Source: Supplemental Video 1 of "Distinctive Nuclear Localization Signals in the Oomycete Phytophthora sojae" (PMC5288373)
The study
The authors fuse candidate NLSs to GFP or to two joined GFPs (2XGFP, about 55 kDa, too large to diffuse passively through nuclear pores), express them transiently in P. sojae, and use confocal microscopy of living hyphae to see where the protein goes. Such an assay needs a dependable way to mark nuclei.

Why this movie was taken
It is part of testing DAPI, a commonly used nuclear dye, as a marker in living hyphae. The hypha expresses PsNLS-2XGFP (green), a reporter carrying a strong synthetic NLS meant to send it into nuclei. It is followed during incubation with DAPI (0.2 µg/ml in the paper's staining protocol). Single panel; only green signal is evident in the frames seen, with no separate DAPI panel. The red rectangle is a region the authors chose to highlight. The printed clock runs from 0 to 3570.05 s over 120 frames, about 30 s apart on average. Whether 0 s is the moment DAPI was added is not stated. No scale bar.

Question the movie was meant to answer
Does the distribution of the green reporter in the hypha change or stay the same during DAPI incubation, and if it changes, when and where?

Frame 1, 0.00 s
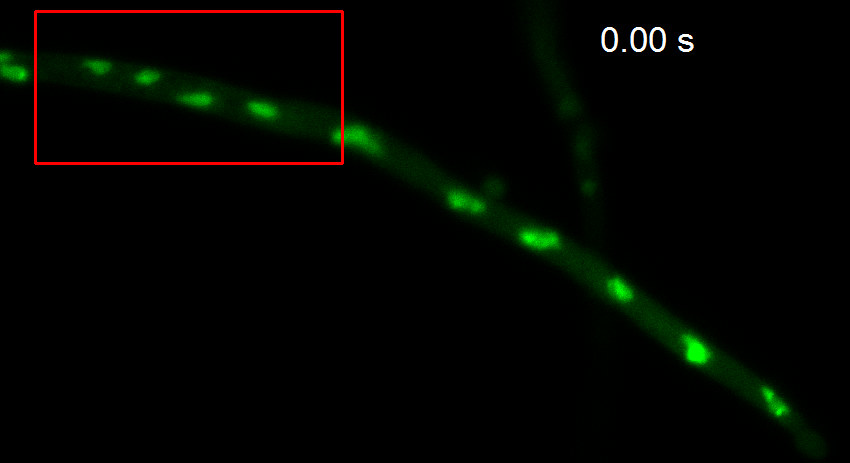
This *P. sojae* hypha is a coenocyte, a tube in which many nuclei share one cytoplasm, so the reporter can reach every nucleus even if only some carry the transgene. PsNLS-2XGFP is made in the cytoplasm. In eukaryotes generally, importins bind such an NLS and carry the cargo through nuclear pores, and Ran-GTP releases it inside. Because 2XGFP is too large to leak back readily, its nuclear enrichment depends on continuing import and on an intact nuclear envelope. DAPI binds DNA, preferentially AT-rich stretches, and the experiment asks whether incubating living hyphae with it disturbs this distribution.

At clock zero, import and retention appear to be working: about a dozen nuclei hold concentrated reporter along the hypha, while the cytoplasm between them keeps only a weak, even signal, probably newly made or not yet imported protein. Many nuclei are elongated along the hyphal axis, and the four in the highlighted region are as clearly delimited as the rest, though dimmer than several toward the tapered end. Nuclear signal is uneven in places, which could reflect subnuclear structure such as the nucleolus, or closely apposed nuclei. The neighbouring hypha is much fainter, through lower expression or lying out of focus. Whether DAPI is already present is unknown, so this is a starting state rather than a proven untreated control.

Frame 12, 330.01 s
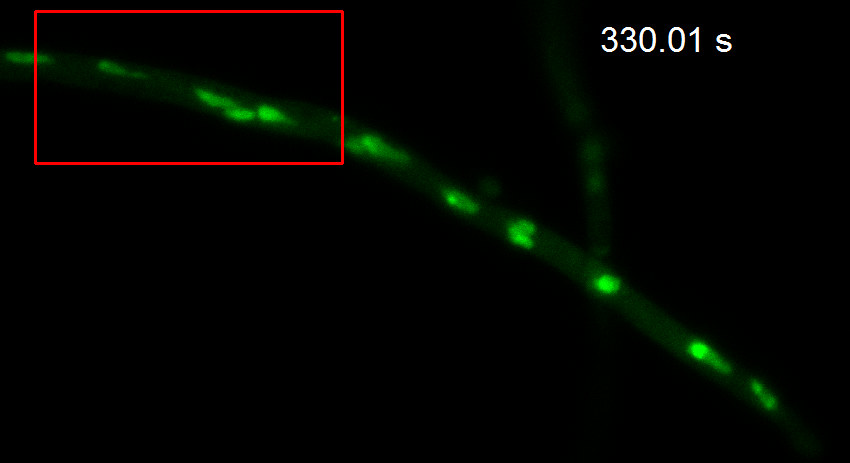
Import and retention still hold through the first five and a half minutes: PsNLS-2XGFP stays concentrated in sharply bounded nuclei, with no rise in the cytoplasm, so no leakage or import block is evident. What changes is where the nuclei sit and how they are shaped. In the highlighted region, nuclei first back away from the tip by roughly half a nuclear length over about 90 seconds, then turn and advance tipward at different rates. The trailing ones catch up with a slower neighbour until three lie almost end to end, having overlapped on the way, while another nucleus enters behind them. This bunching therefore needs no nuclear division.

Several nuclei stretch, some into a rounded body with a tail toward the tapered end, as does one of the brightest farther along. Deformation plus unequal movement suggests pulling by the cytoskeleton. In the related P. palmivora, stretched, independently moving nuclei become much rarer when microtubules are disrupted, whereas round ones are carried by cytoplasmic flow (PMC6775453), so both could act here. The paired lobes midway along the hypha could be two apposed nuclei or one deformed nucleus. Nothing here ties the movement to DAPI.

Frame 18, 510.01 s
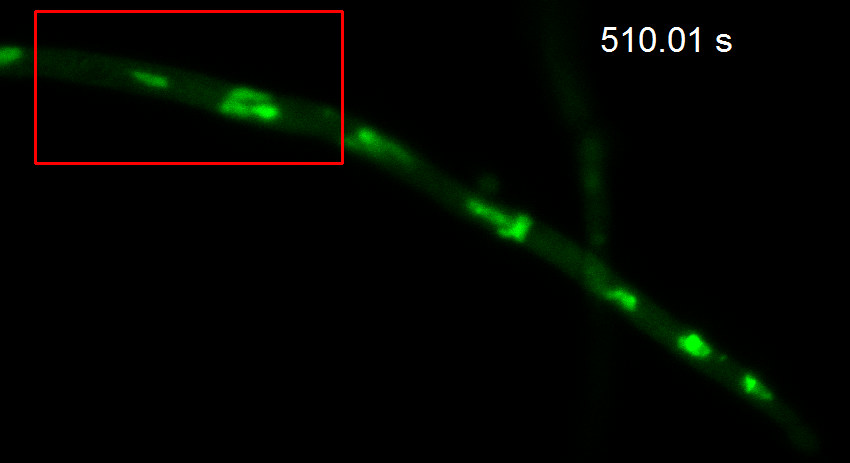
Import and retention still hold at eight and a half minutes: nuclei remain sharply bounded, and the cytoplasm shows no clear rise in PsNLS-2XGFP. Nuclei are moving in steps and in both directions. The bright rounded nucleus near the crossing hypha sends a tail tipward, slides along it as a thin spindle within a minute, then stalls and shortens. It dims while stretched, probably because its reporter is spread out or partly out of focus, not leaking. In the highlighted region, one nucleus waits about two minutes and then jumps tipward, while the one behind it backs away. The three-nucleus group packs more tightly, partly side by side.

Opposite, stop-start movement is hard to explain by bulk flow alone, strengthening the case for cytoskeletal pulling, probably by motors on microtubules. Midway along, a nucleus stretches until it touches the lobed one, which becomes wedge-shaped and then forked; contact does not show fusion.

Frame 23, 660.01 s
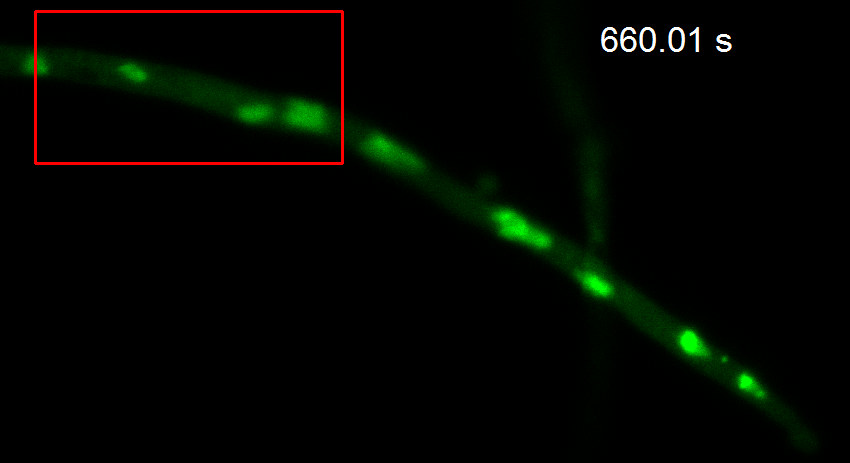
PsNLS-2XGFP still marks every nucleus at eleven minutes, but nuclear contrast in the highlighted region has begun to fall. Its nuclei lose their tails and sharp internal detail, becoming smoother, rounder and dimmer, while the cytoplasm around them brightens, so that nuclei stand out only about fourfold instead of six- to sevenfold. The cytoplasm brightens somewhat along the hypha, but toward the tip the nuclei remain about five times brighter than it. A partial loss of retention or import in the highlighted region would produce this; a local focus shift or nuclear overlap could contribute, so it is not yet proven leakage. The nuclei nearest the tip stay bright and compact.

The three-nucleus cluster breaks up: one nucleus slips behind as a separate oval, while the other two probably make up the broad block that advances tipward. That separation argues against fusion of the whole cluster. The isolated nucleus behind them backs away and then stalls, as another enters from the rear. The one beside the crossing hypha also retreats from the tip. These opposed movements continue to favour cytoskeletal pulling, while the rounding could mean that the pulling force on some nuclei has eased.

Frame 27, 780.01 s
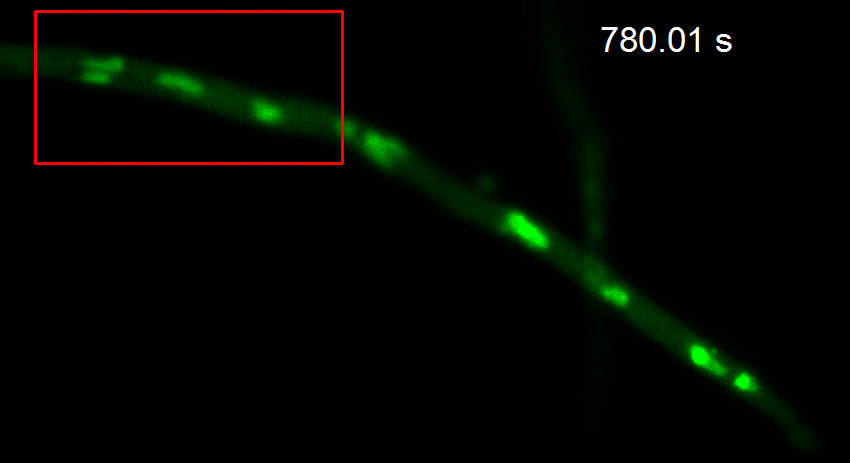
At thirteen minutes PsNLS-2XGFP is still concentrated in nuclei, but the lower nuclear contrast in the highlighted region has not recovered. The nuclei there regain clear edges and elongated shapes, so the smooth, rounded look at eleven minutes owed something to shape or focus; yet the cytoplasm between them stays brighter than in the first eight minutes, and the nuclei still exceed it only about fourfold. Near the tip they exceed it about fivefold. A mild, local loss of retention or import therefore remains possible, though focus is not excluded.

The broad block now resolves into at least two nuclei: one stretches tipward until it nearly touches the next nucleus, while its partner backs away from the tip. The oval behind them retreats faster. It first extends a tapered end away from the tip and then follows it, as if pulled from its leading end. Meanwhile, the nucleus entering from the rear advances and draws alongside one that drifts back, and the two lie stretched in parallel. Such two-way traffic within one short stretch argues further against bulk flow alone and for motors pulling along microtubules, though these are not labelled here.

Farther tipward, the forked pair condenses into one bright body, probably by overlap.

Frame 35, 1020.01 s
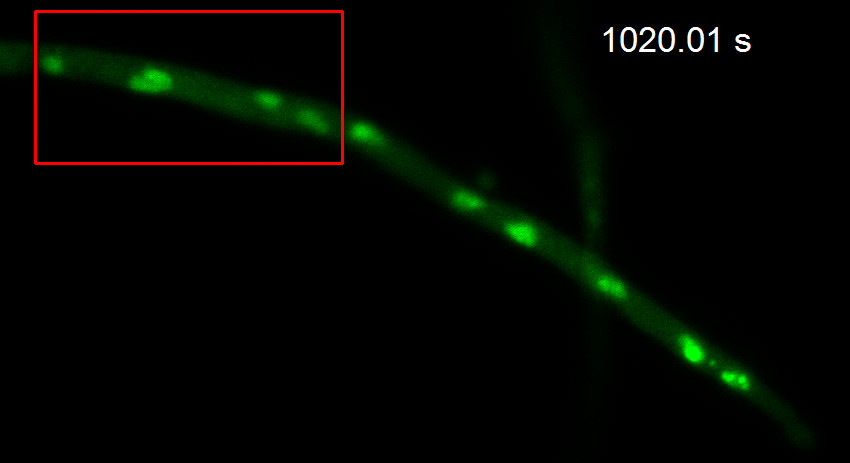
Nuclei still hold concentrated PsNLS-2XGFP at seventeen minutes, but the cytoplasm of the highlighted region has gradually filled with reporter. It is roughly twice as bright as in the first five minutes, while the nuclei there have not brightened with it and now exceed it only about threefold. Toward the tip, cytoplasm is no brighter than at thirteen minutes and contrast stays between four- and fivefold. This local loss of contrast fits partial failure of import or retention, or new reporter that is not being imported; a slow focus change could contribute.

The bright body midway along the hypha separates into two nuclei: the rear one rounds up and retreats from the tip, while its partner stretches tipward, then shortens. Each is dimmer than the combined body, supporting overlap of the forked pair rather than fusion.

Most nuclei farther back now retreat from the tip. The oval catches a slower neighbour and overlaps it, the parallel pair separates as one leaves rearward, and a dim nucleus appears behind the broad block, probably released from it. Shared direction leaves room for rearward flow, but unequal speeds still suggest motor pulling.

The two tipmost nuclei barely travel. The leading one resolves into bright spots, and the tiny spot between the two has been there since about eight minutes; these could be subnuclear domains, reporter aggregates or nuclear fragments.

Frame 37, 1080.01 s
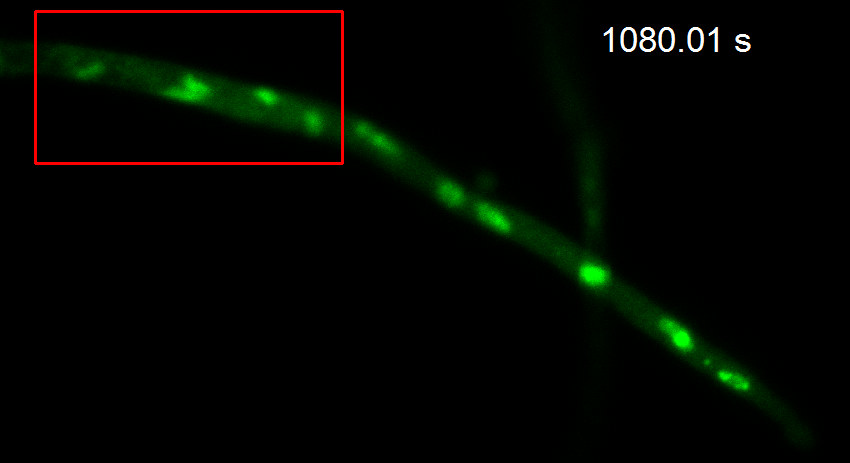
Nuclear traffic has split into two opposing streams at eighteen minutes. In the highlighted region, three nuclei drift slightly farther from the tip and then reverse, and within about half a minute the large overlapping pair jumps tipward, becoming angular and forked. The rearmost nucleus also advances. The nucleus just beyond the region stretches tipward, while those from mid-hypha to the crossing keep retreating towards it. One bulk flow cannot easily make nuclei converge, so the rearward flow allowed for at seventeen minutes now looks less likely and motor pulling more so.

The nucleus at the crossing rounds up from a dim, lobed body into a compact, bright one, probably by shape or focus change rather than a burst of import.

Nuclei remain the brightest compartment, but in the highlighted region only about a third of the visible PsNLS-2XGFP now lies in them, against about half early in the movie and still about half toward the tip. The cytoplasm brightens further in the front half of the region. Farther back it becomes mottled around a rearmost nucleus that turns thin and ragged. Continuing loss of nuclear retention or import would fit; deformation and focus could add to it.

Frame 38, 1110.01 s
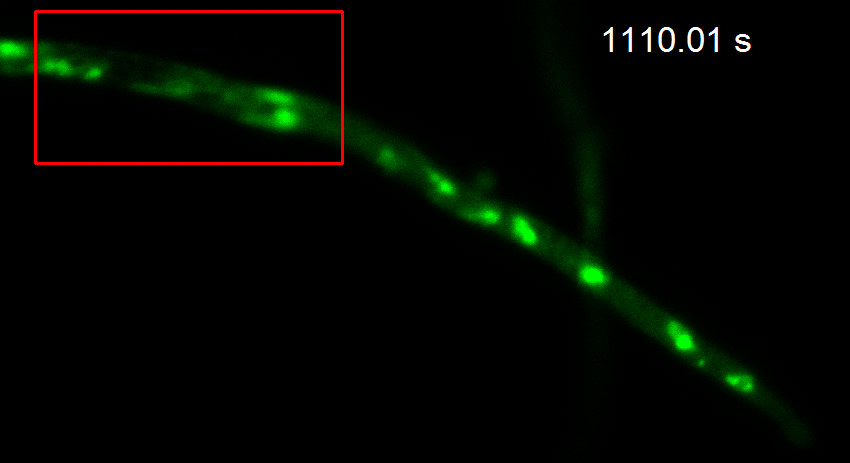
The nuclear traffic becomes a tipward surge within 30 seconds, and the cytoplasm of the highlighted region begins to break up. Bright, compact nuclei enter from farther back in the hypha, and by order along the tube the nuclei from the highlighted region to mid-hypha have advanced. Those that had been retreating before the crossing therefore appear to have reversed, although individual identities are uncertain at this step size. The nucleus at the crossing stays put, and the two tipmost move only slightly.

This shared direction reopens a role for cytoplasmic flow, which the convergence seen a minute ago had made less likely. Unequal displacements and the stationary nucleus still suggest local pulling or anchoring, probably by the cytoskeleton.

Behind the leading nuclei of the highlighted region, even cytoplasm gives way to a dark patch crossed by thin strands, probably vacuole space arriving or expanding. One nucleus there is a dim smear trailing a tail away from the tip, as another, brighter one also does; stretching, focus or reporter loss could explain the dimness. The bright arrivals and compact nuclei farther along argue against loss of reporter from every nucleus at once, but the front of the region keeps the brightened cytoplasm seen before the surge.

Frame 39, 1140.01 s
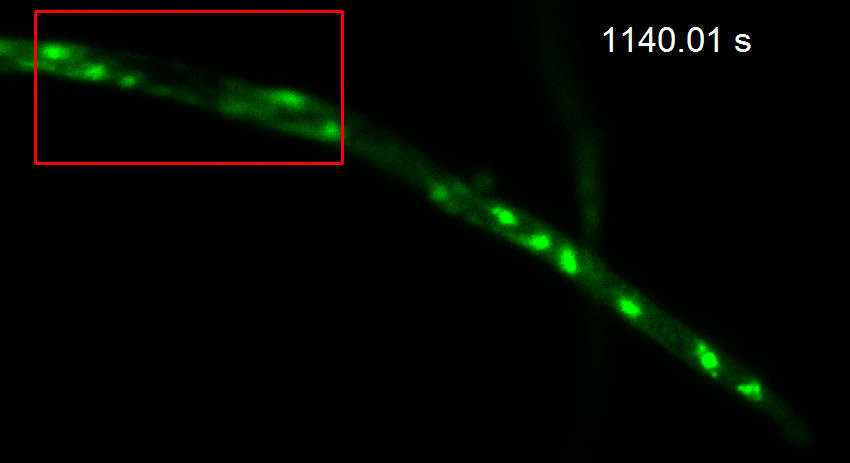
The tipward surge becomes nearly hypha-wide, while dark spaces open in the cytoplasm behind it. The nucleus at the crossing, which my last note called stationary, now moves past it, so any anchoring was brief. Matched by order, nuclei in mid-hypha travel farthest, and the distance shrinks steadily toward the tip, where the leading nucleus barely moves and spacing tightens. The crossing hypha and the tip hold position, so the sample has not drifted.

This graded, shared movement strengthens the case for cytoplasmic flow; in P. palmivora, too, flow-borne nuclei slow near hyphal tips (PMC6775453). Flow alone does not explain why, in the highlighted region, one nucleus probably advances much less than its side-by-side neighbour, so local cytoskeletal pulling or tethering probably still acts.

Behind that pair the tube is now largely dark, with thin cytoplasmic strands, as if a vacuole had displaced the cytoplasm; the dim smear appears to close in, leaving a streak. Around the pair, diffuse PsNLS-2XGFP fills a broad body about as bright as the cytoplasm was just before the surge, so much of it is probably that reporter-rich cytoplasm. Nuclei elsewhere stay compact. The tiny spot advances less than the nucleus behind it, so the two are not rigidly attached.

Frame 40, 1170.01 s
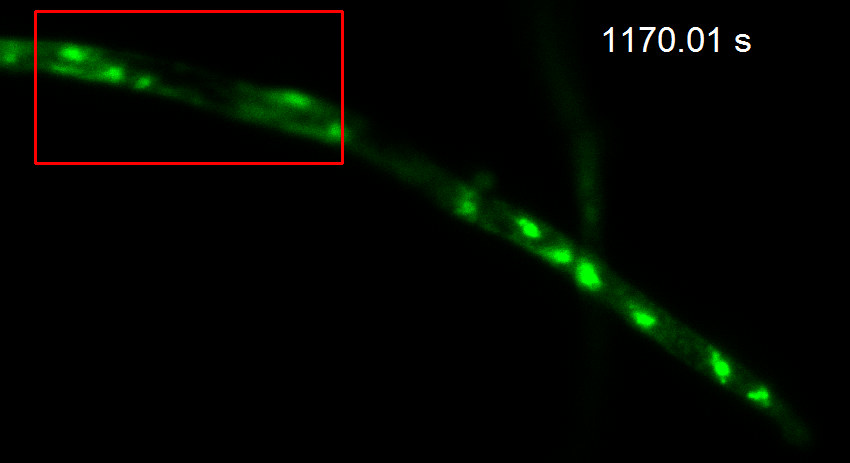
The tipward surge continues, but the broad overlapping pair at the front of the highlighted region resists it. The pair creeps forward while the three nuclei behind it gain about twice as much ground and those ahead move faster still, so the gap behind closes and the gap ahead widens. Uniform flow cannot do this, so the pair is probably tethered or pulled back by cytoskeleton, or wedged against the hyphal wall.

From mid-hypha onward, travel still shrinks steadily toward the tip and no nucleus passes another, as expected of flow that slows there. Several nuclei trail tapered tails, suggesting drag or pulling at their front. Small bright spots beside the second nucleus from the tip now advance with it, weakening my remark that such a spot moves independently.

The tube just ahead of the pair now darkens, as the stretch behind it already had, leaving thin strands, and the cytoplasm around the crossing becomes a fine network. These dark spaces are probably vacuoles, so the cytoplasm seems to be breaking up along much of the hypha. Between them, diffuse PsNLS-2XGFP still surrounds the pair, making nuclear outlines hard to trace, so partial loss of retention or import is plausible there. The nucleus ahead of the pair also turns broad and diffuse, perhaps through reshaping or focus; nuclei around the crossing and toward the tip remain compact.

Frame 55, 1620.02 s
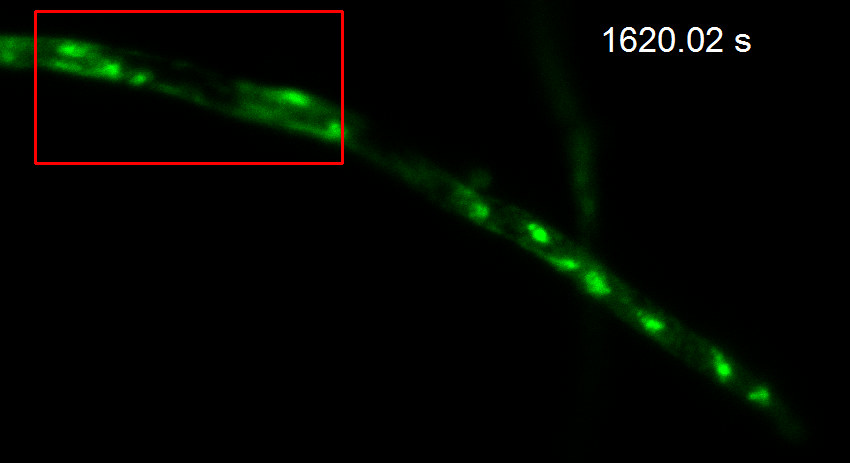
The hypha's independent nuclear traffic has stopped. The tipward surge dies away as a short residual advance of the nuclei around the crossing, mostly complete within the first 90 seconds. Afterwards nuclei hold their order, and only slow creep remains: the nuclei at the rear of the highlighted region slip back from the tip by about a third of a nuclear length, while those at the crossing barely shift. Losing both shared flow and two-way movement suggests that cytoplasm and motors have stalled together, perhaps through energy loss or altered turgor. DAPI toxicity or repeated illumination could cause that, but this movie has no control to tell them apart.

PsNLS-2XGFP still marks most nuclei, though the one at the crossing becomes dimmer and patchier; focus or partial reporter loss could explain this, while bleaching is unlikely because the highlighted region brightens. There, the broad body stays diffuse and gains slightly in brightness between its brighter edges, and diffuse signal also surrounds the rear nuclei. Much of this signal is probably cytoplasmic, so partial loss of retention or import is plausible in both places. The dark, probably vacuolar spaces that opened during the surge persist, bordered by thin strands.

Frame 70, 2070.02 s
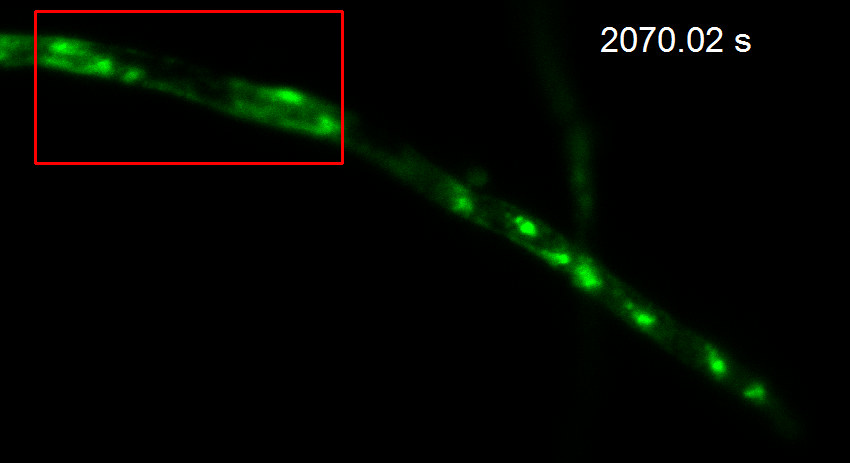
The hypha's cytoplasm is creeping slowly away from the tip, while the independent, stop-start nuclear traffic seen earlier stays absent. Over seven and a half minutes, travel is greatest in mid-hypha, at only about half a nuclear length, and dwindles toward the tip; the rear nuclei of the highlighted region retreat too, but begin to edge back tipward in the last few minutes. The tip itself draws back about as far as the nuclei beside it, so those barely move within the tube. The crossing hypha and a particle stuck to the hypha move far less than the mid-hypha nuclei, so drift cannot explain most of the creep there. Nuclei keep their order and nearly fixed shapes, and even the small bright spots around the crossing move with them. Passive movement of a stiffened or poorly driven cytoplasm, perhaps under a small pressure change, fits better than separate motors.

PsNLS-2XGFP distribution is not static. In the highlighted region, diffuse signal in the broad body and around the rear nuclei rises by about 10 to 20 percent, while the brightest nuclear parts there hardly change; toward the tip the nuclei keep their contrast. Slow loss of retention, continued synthesis without import, or a slow focus change could do this. The stall's cause, including any DAPI effect, remains unresolved.

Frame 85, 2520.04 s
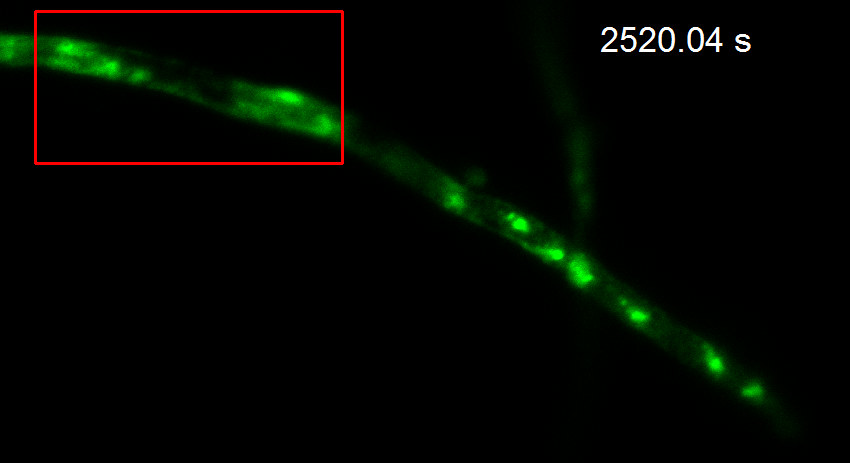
The hypha's slow creep no longer fits one body of cytoplasm sliding rearward. Nuclei from mid-hypha to the tip still drift away from the tip, by less and less toward it, but the three at the rear of the highlighted region now edge tipward by a similar small distance. The broad body between them stays put, so both sides converge on it. The cytoplasm could be slowly contracting or losing volume around an anchored or wedged mass, a guess that fits better than a single pressure-driven flow. Order and spacing barely change within each group, and stop-start motor traffic has not resumed.

PsNLS-2XGFP remains concentrated in most nuclei, including those around the crossing. The broad body looks slightly more filled in between its bright edges, which keeps local reporter loss into cytoplasm plausible, though compaction or focus could do the same. No hypha-wide leakage is evident at 42 minutes, and nothing here links the stall to DAPI.

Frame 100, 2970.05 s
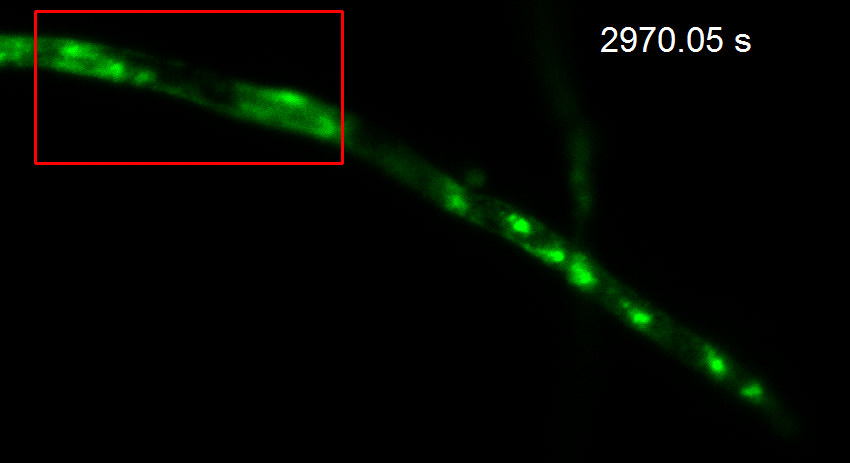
The hypha's cytoplasm stays nearly stalled, and its slow creep changes direction. Nuclei from mid-hypha to the crossing edge slightly farther from the tip for three to four minutes, then turn and end marginally tipward of where they began, while the crossing hypha holds position. The three nuclei at the rear of the highlighted region pause for about five minutes and then move tipward in the last two to three, along with the broad body and the mid-hypha nuclei, so the two sides no longer converge. That weakens my suggestion of contraction around an anchored mass; small, fluctuating pressure differences along the tube are now a better guess. Every shift is well under a nuclear length, order is kept, and no stop-start motor traffic returns.

PsNLS-2XGFP remains concentrated in the nuclei from the crossing tipward, so the reporter does not need ongoing nuclear transport along the hypha to stay in place. In the broad body, signal between the bright edges keeps rising slightly while the edges do not, so nuclear outlines fade into it. That fits local reporter loss into cytoplasm or reporter that is no longer imported, though focus or packing could contribute. It is not spreading beyond the region, and any DAPI effect remains unproven.

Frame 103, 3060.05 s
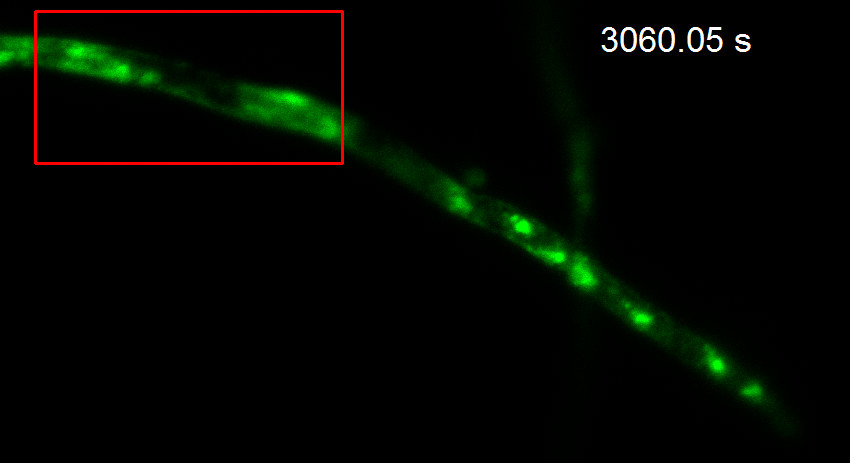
The hypha stays in its stalled state. Over 90 seconds its contents only creep tipward, most at the rear of the highlighted region, where the nuclei gain a fraction of a nuclear length. The broad body and mid-hypha nuclei move barely at all, and the tipmost hold position. Another bright patch, probably a nucleus, edges in from farther back. A steady, graded shift with order and shape preserved fits slow passive flow that fades toward the tip, and no stop-start motor traffic returns.

PsNLS-2XGFP distribution does not change measurably in this short interval: nuclei around the crossing and near the tip stay compact and bright. In the highlighted region, diffuse signal surrounds the rear nuclei as well as filling the broad body, so partial loss of retention or import could involve several nuclei there, although crowding, overlap or focus remains possible. Over 90 seconds the diffuse signal does not progress, and DAPI's role is still untested.

